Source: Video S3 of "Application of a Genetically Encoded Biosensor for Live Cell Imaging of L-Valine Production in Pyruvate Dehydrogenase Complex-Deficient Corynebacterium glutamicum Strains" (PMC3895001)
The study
The authors put a fluorescent amino acid sensor into the chromosome of engineered L-valine-producing bacteria and film single cells in 1 µm high microfluidic chambers with constant medium flow.

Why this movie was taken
To follow individual cells of the ΔaceE Δpqo Δpgi sensor strain, which also carries plasmid pJC4-ilvBNCE-crimson (L-valine synthesis genes and a far-red plasmid marker). Phase contrast is grey; yellow is presumably eYFP, the output of the Lrp sensor, which responds to L-valine, L-leucine, L-isoleucine and L-methionine inside the cell. Whether the far-red marker is shown is not stated. In this type of experiment cells get minimal medium with acetate and glucose, then glucose only (changed after 18.5 h in the related experiments; not confirmed for this movie) to start production. Images were taken every 15 min; no clock is visible in the supplied frames. Scale bar 5 µm. The movie opens with a title card.

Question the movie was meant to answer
How do individual cells of a colony compare in growth, appearance and sensor signal over time?

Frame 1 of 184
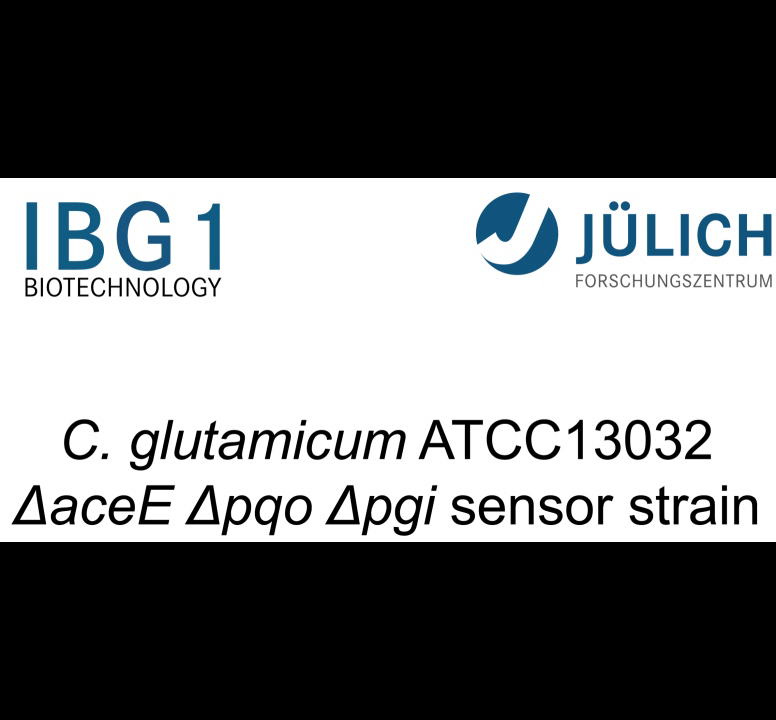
Corynebacterium glutamicum is a rod-shaped actinobacterium known to grow by adding wall at its poles and to divide by a snapping separation that often leaves daughters in a V. In this strain, loss of AceE disables the pyruvate dehydrogenase complex, so glucose-derived pyruvate cannot become acetyl-CoA by that route, and loss of Pqo closes a bypass through acetate. The cells therefore depend on supplied acetate to grow, and without it pyruvate can be diverted into L-valine by the plasmid-encoded IlvBN, IlvC and IlvE enzymes. Loss of Pgi pushes glucose into the pentose phosphate pathway, which supplies NADPH for valine synthesis.

Lrp senses valine, leucine, isoleucine and methionine inside the cell and, in the published sensor design, activates the brnFE promoter driving eYFP. The signal is thus an indirect report of amino acid level, not specific to valine; it lags behind synthesis and is diluted by growth.

The shallow, perfused chamber should hold a colony in one layer, so that differences in growth, shape and sensor output can be followed between related cells. This frame is only the title card naming the strain; it shows no cells, so their starting growth and sensor state remain unknown.

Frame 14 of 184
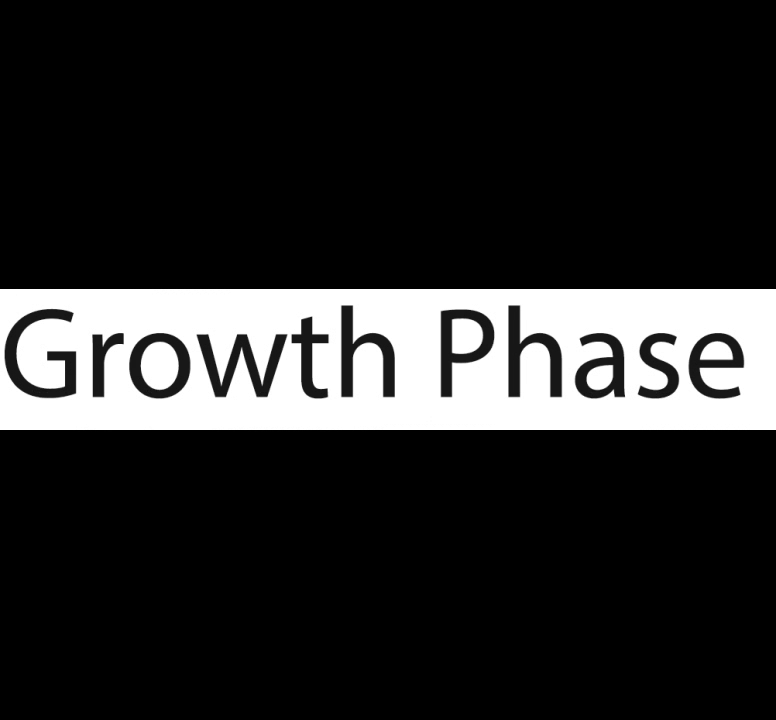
The cells are about to be shown in what the authors call the growth phase, which probably means medium containing both acetate and glucose, although this card names neither carbon source. In such medium, acetate is activated to acetyl-CoA by acetate kinase and phosphotransacetylase, independently of the missing AceE and Pqo routes. It can then feed the TCA cycle, the glyoxylate shunt and lipid synthesis, including the mycolic acids of the envelope, so the rods should be able to elongate and divide.

In other work on AceE-deficient strains, valine formation is low while acetate lasts, partly because acetate represses glucose uptake. I would therefore expect weak eYFP in most cells here, with any bright cell standing out as an exception. No bacteria are visible yet, so neither growth nor sensor output can be judged, and the card frames cannot be counted as culture time.

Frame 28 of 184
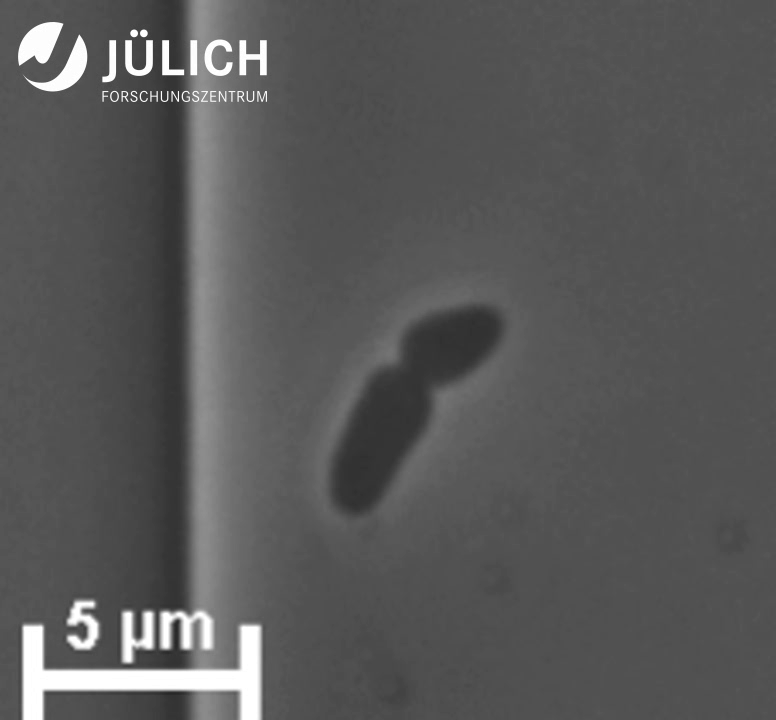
The colony appears to start from one pair of rods, probably sisters from a recent division, still touching end to end and bent at the junction. That bend fits the snapping separation of *C. glutamicum*: after septation, related bacteria rupture the outer wall on one side within milliseconds, and the remaining wall acts as a hinge. The split itself is not seen here, and phase contrast cannot show whether a septum is still closing or the cells are merely touching.

The partners are unequal, roughly 3.5 and 2.5 µm long. Uneven division is plausible because this species lacks the Min system that centres the septum in many rods, but different growth since division could also explain it. Both cells are evenly dense and smooth in outline, with no sign of lysis.

No eYFP signal is visible in either cell, consistent with low levels of the Lrp-sensed amino acids, as expected with acetate present. Growth cannot yet be measured, since this is the first view of cells.

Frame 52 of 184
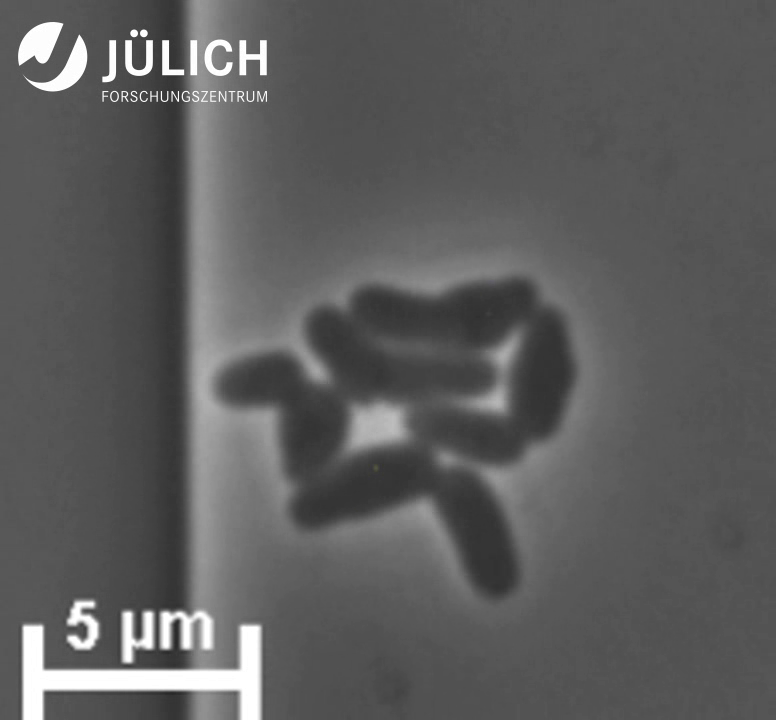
The cells are growing and dividing through successive rounds, turning the founding pair into at least eight rods, so carbon supply, presumably including acetate, supports both biomass and envelope synthesis. The larger founder divides first, into a short and a long daughter; this supports uneven septum placement as one source of size differences. The smaller founder elongates longer before dividing, so related cells divide out of step. Each image is shown for two frames, so at 15 min per image these two doublings in number take about 3 h, with cell area nearly tripling.

New sisters lie at sharp angles, consistent with snapping, and the folded chains become a compact, nearly flat cluster. Several rods have a narrow tip on a wider body, probably where DivIVA-organised polar growth adds new wall. The top and middle rods are bent or indented, so septation there may be unfinished.

The rods remain essentially dark for eYFP. The very few isolated specks fall on cells rather than on the empty chamber, so they could be traces of eYFP or autofluorescence at the display threshold, but they are too sparse to show induction. Low amino acid levels and dilution by growth could both contribute.

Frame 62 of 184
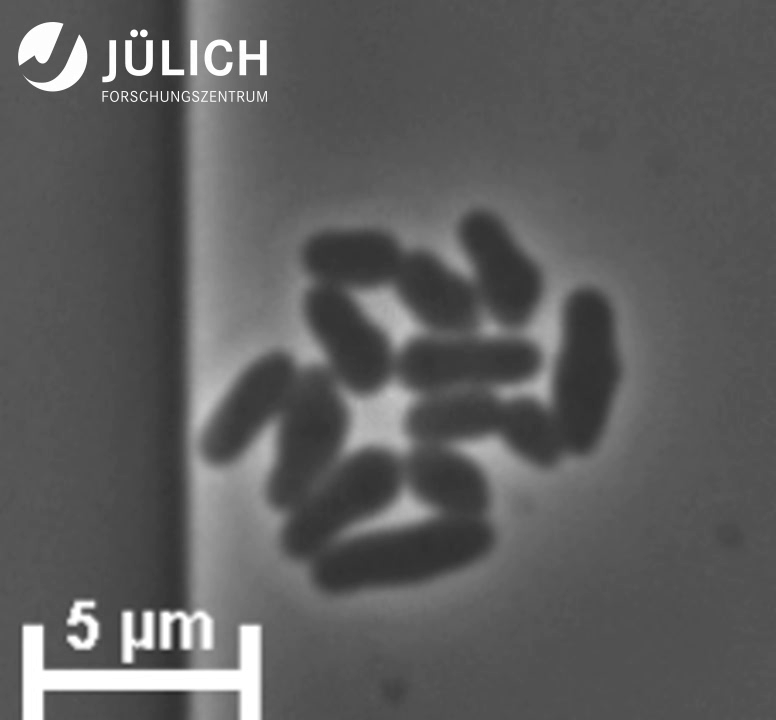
The colony keeps dividing at nearly its earlier pace, from eight rods to thirteen in about 75 min, but biomass appears to rise more slowly: cell area doubles in roughly 3 h here, against about 1.5 h at the start. Much of this gain in number therefore comes from splitting rods that were already long, leaving shorter cells, although close packing hides some cell edge. The bent top and middle rods, which seemed unfinished before, separate first, followed by the lower-left rod, then the longer top daughter and the lower-middle rod. The separations appear between successive images with abrupt changes of angle, supporting snapping after a slower septation. When the lower-left rod divides, its neighbour swings sharply around their shared contact, so released wall tension probably moves still-adhering relatives as well as the new sisters.

Unequal divisions recur: the top rod gives long and short daughters, and the long one divides again while the short one is still elongating. Starting closer to division size would explain this, though differences in pole age could contribute. The right-hand rod lengthens without dividing, with a wide middle and narrower ends that fit polar growth.

No cell shows a diffuse eYFP signal, so Lrp activation remains below visible level, as expected if acetate still feeds growth.

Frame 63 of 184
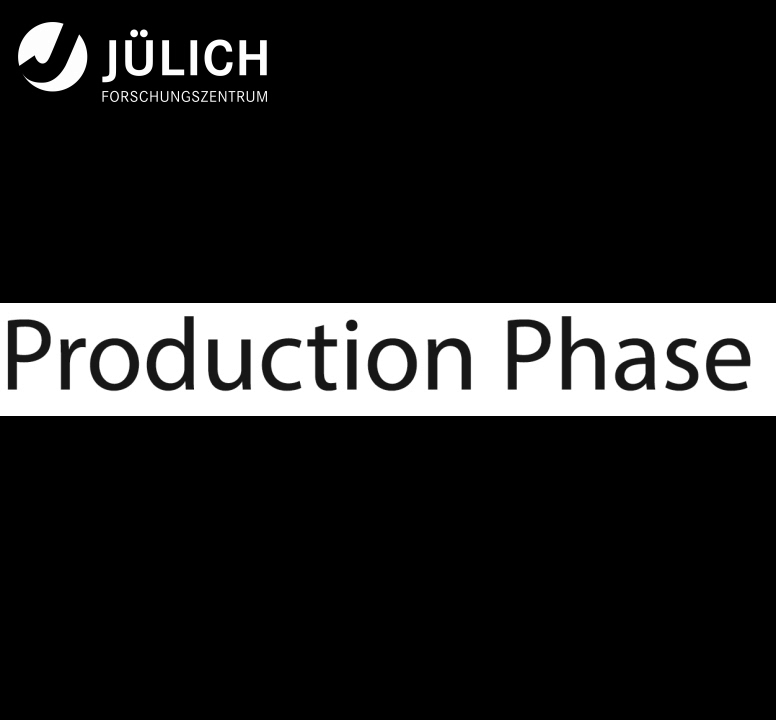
The cells are now entering what the authors call the production phase, probably a change to glucose-only medium, although the card does not state it. Constant flow should remove acetate quickly, closing this strain's main route to acetyl-CoA. I would expect elongation and division to slow as TCA intermediates and lipid precursors run short, while released glucose uptake supplies pyruvate; other PDHC-deficient strains cannot grow on glucose alone, yet still convert it to pyruvate, alanine and valine (PMC4625470). Acetohydroxy acid synthase (IlvBN) would then condense pyruvate toward valine, with NADPH from the pentose phosphate pathway supporting the later steps. Lrp-driven eYFP should rise after a delay and, with little growth to dilute it, accumulate.

No cells are visible, so no response can be claimed yet. The baseline is about thirteen healthy-looking rods without visible eYFP.

The growth phase spans only 18 distinct images, about 4 h at 15 min each. If the switch came at 18.5 h, images were skipped or earlier growth omitted.

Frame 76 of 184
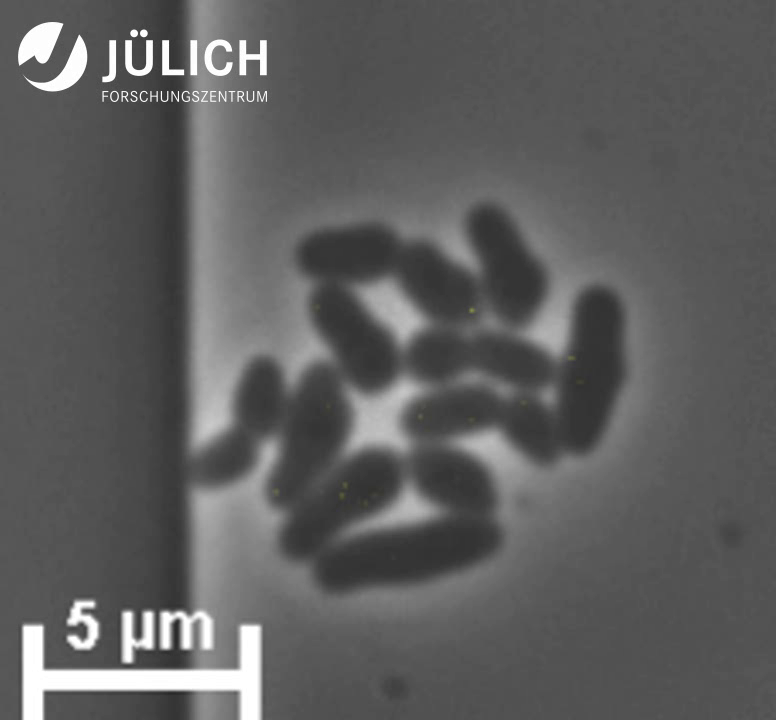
The colony enters production with about fifteen intact rods, up from the roughly thirteen counted before the card. Cells therefore kept dividing close to the switch, and the medium change has not visibly stopped or damaged them. The rods have barely moved and the colony's cell area is almost unchanged, so little time probably passed behind the card. I cannot say whether the two separations came before or after acetate left. Cells already past septum formation could finish dividing on existing lipid and wall precursors.

Cell-cycle differences carry into production: the bottom and right-hand rods are about 3.5–4 µm long and undivided, while the paired cells at the chamber wall are under 2 µm. The same starvation therefore reaches cells with different biomass and closeness to division.

No rod has diffuse eYFP, as expected if Lrp activation, transcription and fluorophore maturation lag behind valine synthesis. However, faint specks are now more numerous and lie almost entirely over cells, several in one lower-left rod. Weak eYFP or autofluorescence could be lifting scattered pixels above the display threshold there.

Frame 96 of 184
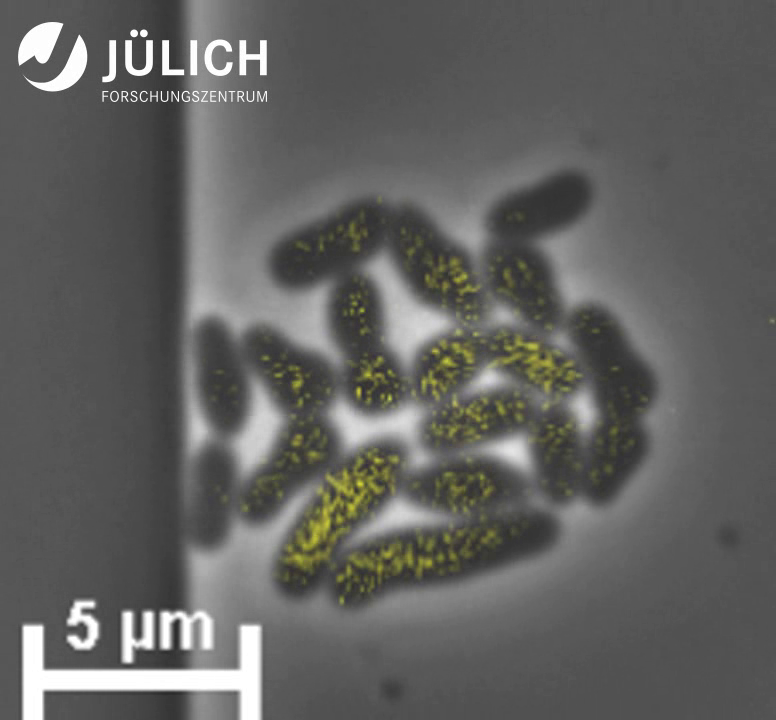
The colony has switched on the Lrp sensor while growth slows, as expected if glucose-derived pyruvate is being diverted into valine once acetate is gone. eYFP appears first in the lower-left rod and, less strongly, in a rod near the colony centre, then in the central pair, and within about 2.5 h reaches nearly every cell. The first rod is the one that already carried most specks, which were therefore probably emerging eYFP; the graininess fits weak signal at the display threshold better than protein clusters.

Intact rods rise only from about fifteen to eighteen in ten images, and cell area now grows at a rate that would need about 7 h to double. The bottom rod still elongates by more than 1 µm, so reserves or residual acetate probably support some growth. The rod left of the central pair, smooth before, acquires a waist within two or three images, probably a septation site, but does not visibly part.

Dilution alone cannot explain the uneven output: the brightest rod and the nearly dark pair at the wall all remain undivided. The top-right sisters separate before visible induction and then differ, so their inherited state, plasmid copy number or Lrp activation may differ.

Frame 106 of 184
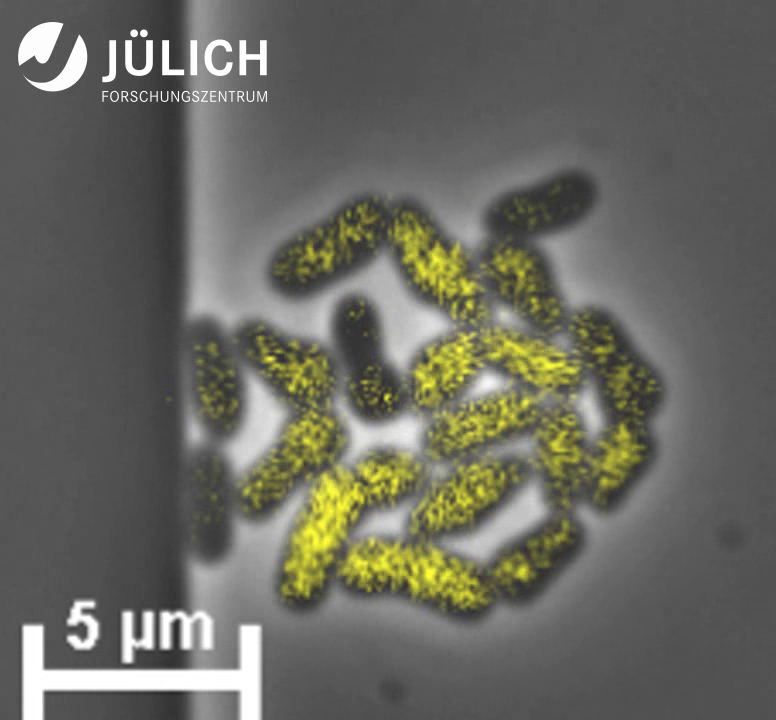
The colony is now accumulating eYFP in nearly every rod, so Lrp activation probably persists and synthesis outruns dilution. The cells still divide occasionally: the long bottom rod separates first, then the brightest rod. Dimming of the whole colony partway through reverses quickly and is probably optical, so I trust the net rise more than its steps.

The bottom rod's right end was already darker than the rest before separation, and becomes the shorter, dimmer daughter. Because soluble eYFP should mix through one cytoplasm within seconds, a septum had probably sealed beforehand, letting the sisters' expression diverge before snapping. Daughters of the brightest rod also differ.

The narrow-waisted central rod runs the other way: it resembled its neighbours but has faded, especially in its upper half, and looks slightly shrunken without dividing. Leakage, proteolysis or acid quenching of eYFP could explain this, possibly reflecting failing physiology, though lysis is not evident. The top-right rod and lower wall rod remain weak without dividing, so dilution does not explain their low output.

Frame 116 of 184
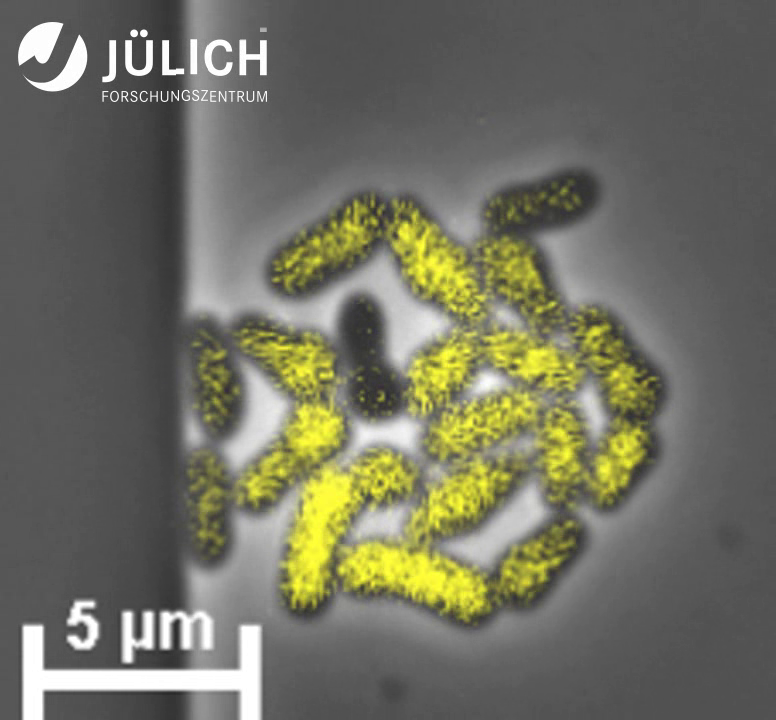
The colony has nearly stopped growing but keeps building up eYFP, as expected if acetyl-CoA shortage limits biomass while Lrp stays active. About twenty rods keep almost the same lengths and neighbours, with no clear new separation and only about 3% more cell area, while total eYFP rises by about 70%, so even modest synthesis of stable eYFP would accumulate undiluted. The brightest rod and its bottom neighbour still lead, although the brightest is close to saturating the display.

The lower wall rod, nearly dark before, now glows throughout, and the top-right rod gains a little. Their earlier weakness therefore looks at least partly like delayed induction rather than inability to respond. In the lower rod of the pair near the wall, the inner half becomes brighter than the outer half; a sealed septum could explain this, as in the earlier bottom rod.

The narrow-waisted central rod fades further, leaving sparse signal mainly in its lower half. It remains phase-dark and intact, which argues against lysis. Slow leakage of soluble protein, proteolysis or acid quenching all remain possible, because phase density does not report loss of one protein.

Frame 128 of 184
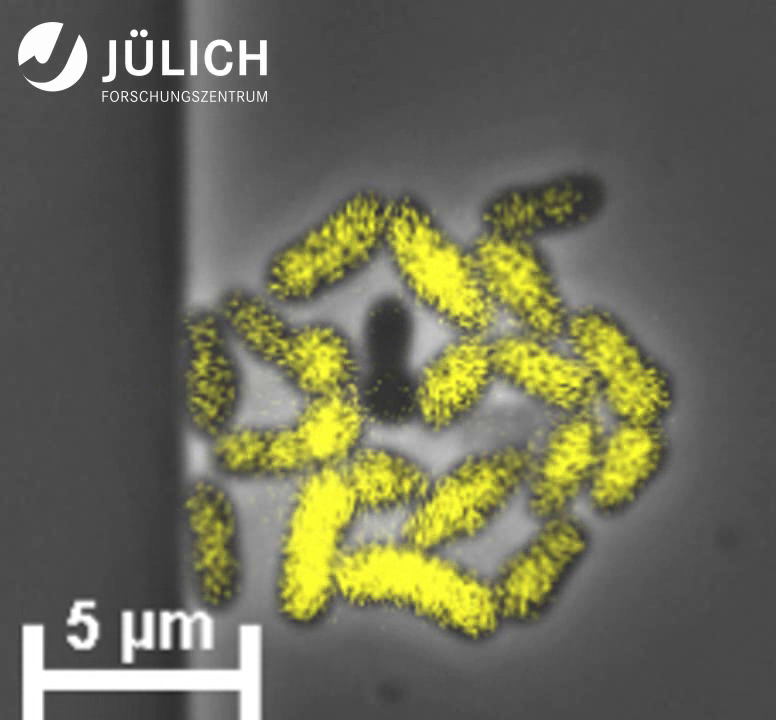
One well-induced rod in the colony centre has lysed: its phase density and eYFP vanish together within one 15-min interval, leaving a pale ghost that keeps a rod outline before becoming faint and distorted. Bleaching or shutting down the sensor would not remove cell density, so the membrane probably ruptured and released the cytoplasm, while the wall held its shape for a time. Weakened envelope synthesis under acetyl-CoA shortage is one possible cause, but its neighbours survive. The narrow-waisted rod differs: nearly all its eYFP is gone, yet it stays phase-dark, so it has not lysed this way.

Division has not ended, although cell area hardly rises. Both members of the pair near the wall bend sharply and appear to divide into dim outer and brighter inner daughters. In the lower rod this supports the suspected sealed septum, and its swinging outer daughter probably pushes the lower wall rod away. Most survivors still gain eYFP, so Lrp output continues to outrun dilution, but the rise is much slower than before. The extra brightness of the last image comes with a blurred background and is partly optical.

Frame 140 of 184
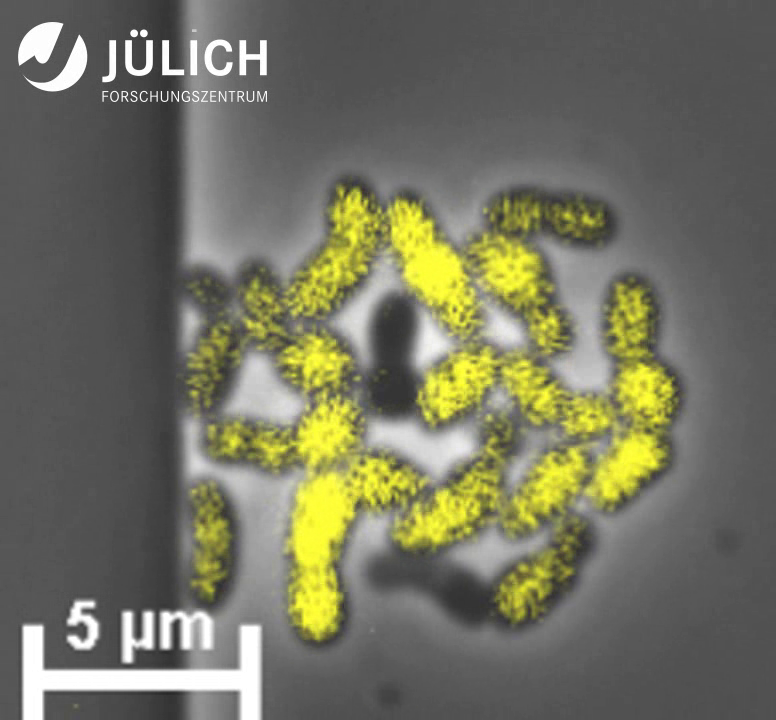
The colony now shows cell death and a cluster of divisions side by side. The strongly induced bottom rod loses nearly all its eYFP within one 15-min interval, shortens and pulls away from its brightest neighbour. Its wider half stays phase-dark, while its narrow half pales progressively over the next images. Such sudden loss fits membrane failure with leakage of soluble protein and turgor better than promoter shutdown or slow proteolysis, though sudden acidification could also quench eYFP. The gradual paling of one half supports loss of cytoplasm, with denser material staying inside an intact wall; a septum between the halves could explain why they differ.

About eight survivors bend, constrict or divide: first the upper wall rod and top-right rod, then the top-left and lower-central rods, later the right-hand, central-right and brightest rods. They do so with little prior elongation, suggesting that slowly built septa are finally separating and giving short daughters. Several daughters are unequal, including the lower-central rod's small, dim one, fitting expression that diverged behind a septum. Surviving cells together still gain about a tenth in eYFP, so the rise is slowing rather than over; the brightest are at the display ceiling and can no longer show a gain.

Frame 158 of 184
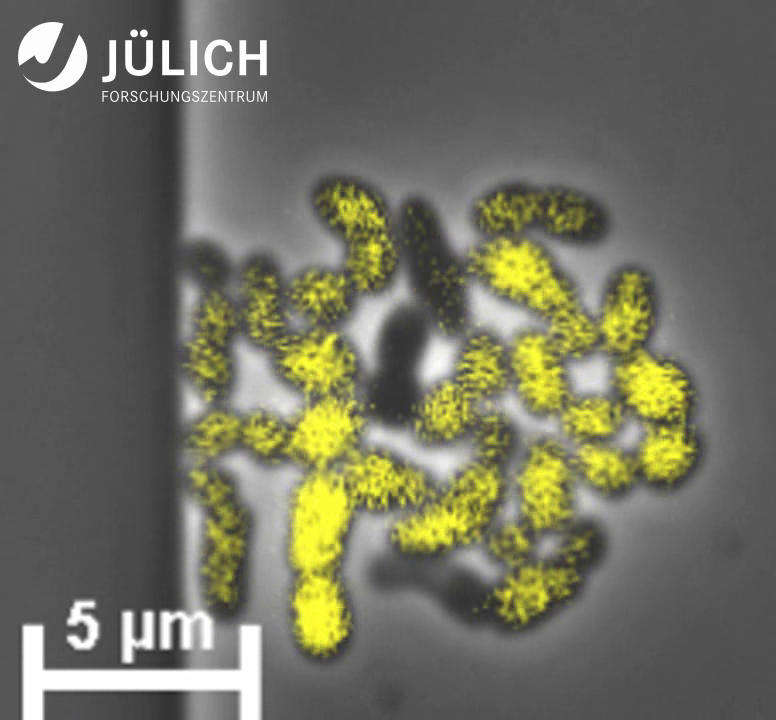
The colony is undergoing largely reductive division: at least five more rods split into short cells while total cell area stays almost constant, so septa are being completed with little new biomass. The lower-right rod separates first, leaving a small, dim daughter; the top-left and right-hand rods follow, then the central rod. These sharp changes of angle again fit snapping of septa that were already built.

One strongly induced rod at the top fails differently from the lysed cell. After staying at the display ceiling, it loses nearly all its eYFP in steps over four 15-min intervals, about 1 h, while remaining phase-dark and keeping its width. The graded loss in a non-dividing cell rules out dilution and argues against sudden rupture; slow leakage, acid quenching or proteolysis remain possible. Strong induction evidently does not ensure survival, although the brightest pair persists. The small daughter of the upper wall rod, dim from the start, also loses most of its remaining signal without disappearing.

The other survivors peak early in this stretch and then dim slightly, by about a tenth, with image-to-image flicker. Division alone should not lower eYFP concentration, so synthesis may be weakening in some cells.

